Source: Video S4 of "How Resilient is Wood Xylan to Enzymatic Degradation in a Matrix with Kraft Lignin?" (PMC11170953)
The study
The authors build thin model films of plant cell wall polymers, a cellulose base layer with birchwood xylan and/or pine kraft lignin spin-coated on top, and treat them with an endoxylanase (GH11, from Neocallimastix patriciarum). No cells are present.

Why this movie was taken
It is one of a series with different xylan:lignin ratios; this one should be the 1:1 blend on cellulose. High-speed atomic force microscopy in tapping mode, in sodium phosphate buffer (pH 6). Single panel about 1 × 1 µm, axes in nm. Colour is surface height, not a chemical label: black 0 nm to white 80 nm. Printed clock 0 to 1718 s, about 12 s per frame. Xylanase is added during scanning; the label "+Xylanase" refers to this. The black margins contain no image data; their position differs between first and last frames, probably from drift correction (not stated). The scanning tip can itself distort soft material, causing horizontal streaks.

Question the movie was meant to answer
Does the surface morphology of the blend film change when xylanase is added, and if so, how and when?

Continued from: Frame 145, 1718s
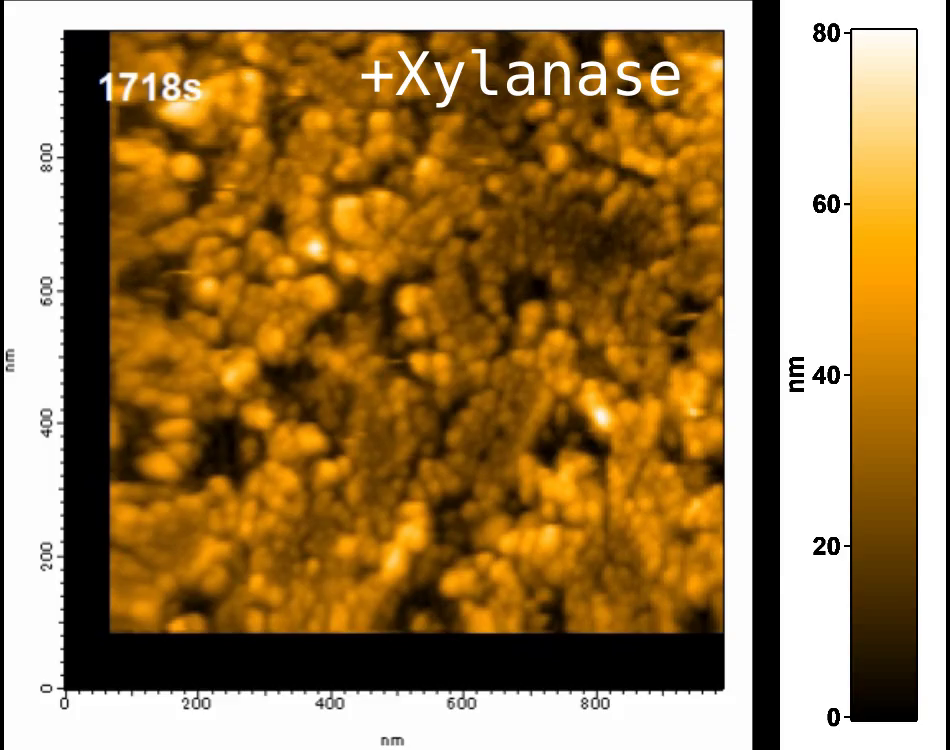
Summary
The film imitates pulped wood: xylan and kraft lignin blended over cellulose, held by entanglement and weak contacts. GH11 endoxylanase cuts internal xylan bonds but neither lignin nor cellulose, so it should release short fragments and loosen domains that xylan ties together.

The blend was stable in buffer to about 190 s. It then wore slowly and unevenly from about 239 s. A weak aggregate at the ridge failed between 799 and 895 s, and a smaller mound sank between 931 and 954 s, by the time the enzyme label appeared at 954 s. Tracking failures and a vertical offset followed, yet the 1002 s scan matched the pre-disturbance film. By 1038 s a patch had gone at the old weak spot, and from about 1050 s losses spread: one paired point vanished at 1109–1121 s, the tall block was notched at 1121–1181 s and the wall between the central pits sank. More pits opened to 1420 s; the last paired point toppled at 1527–1539 s and a pit opened at its base by 1563 s. By 1718 s a patchy, coherent network of rounded grains remained. Xylanase probably loosened accessible xylan, while entangled or lignin-shielded material held the rest.

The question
Partly answered. The morphology clearly changes after xylanase is added: merged mounds at 835 s become an eroded, grainy film at 1205 s and a more open network of distinct knobs and pits at 1718 s. Nothing is stripped in the first 50 s; losses spread from roughly 95–170 s after the label. The share of surface sinking by more than 8 nm in two minutes is about 0.1% in the stable baseline, at most about 3% in later pre-label wear, 7–10% in the first minutes of erosion, and 3–4% at the end. Change proceeds by patchy loss of caps and whole grains, not removal of a layer. A companion xylan-lignin film scanned for about 400 s without enzyme shows at most 0.5%, and two other blend films in the series also erode faster after xylanase, which supports an enzyme effect. Its share here stays uncertain, because wear and aggregate loss preceded the label, the addition coincided with tracking failures, a changed tip could sharpen grains, and this film has no enzyme-free twin. Heights are rescaled and levelled scan by scan, so only local relief is reliable.

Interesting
Some aggregates seem to detach rather than dissolve. A knob rose by 1241 s and became a pit by 1300 s; the last paired point toppled after a neighbouring pit widened, and its base soon followed. Pure xylan assemblies treated with the same enzyme also break down stepwise, yet are stable without it (PMC11898079). Moderate confidence, since the tip may remove weakened pieces. Test: compare scanned and unscanned areas, and look for particles and xylo-oligosaccharides in the buffer.

Spreading erosion lagged the label by about one and a half to three minutes. This could reflect mixing, lignin capturing enzyme, or many cuts being needed before domains fail; lignin from steam-pretreated spruce adsorbs and inhibits several GH11 xylanases (PMC9107766). Low confidence in which. Test: vary enzyme dose and lignin content, image labelled enzyme, and include heat-killed enzyme and buffer-only injections.

Rounded grains emerge as the smoother covering is lost, fine on the large hollow's floor and coarser around it. In two companion blend films, a fibrous covering likewise disappears after xylanase and leaves rounded grains, so the grains are probably the material xylanase cannot cut, perhaps lignin-rich. Moderate confidence, because tip shape affects grain size and height has no chemistry. Test: nanoscale infrared mapping, or bare-cellulose and lignin-only controls.

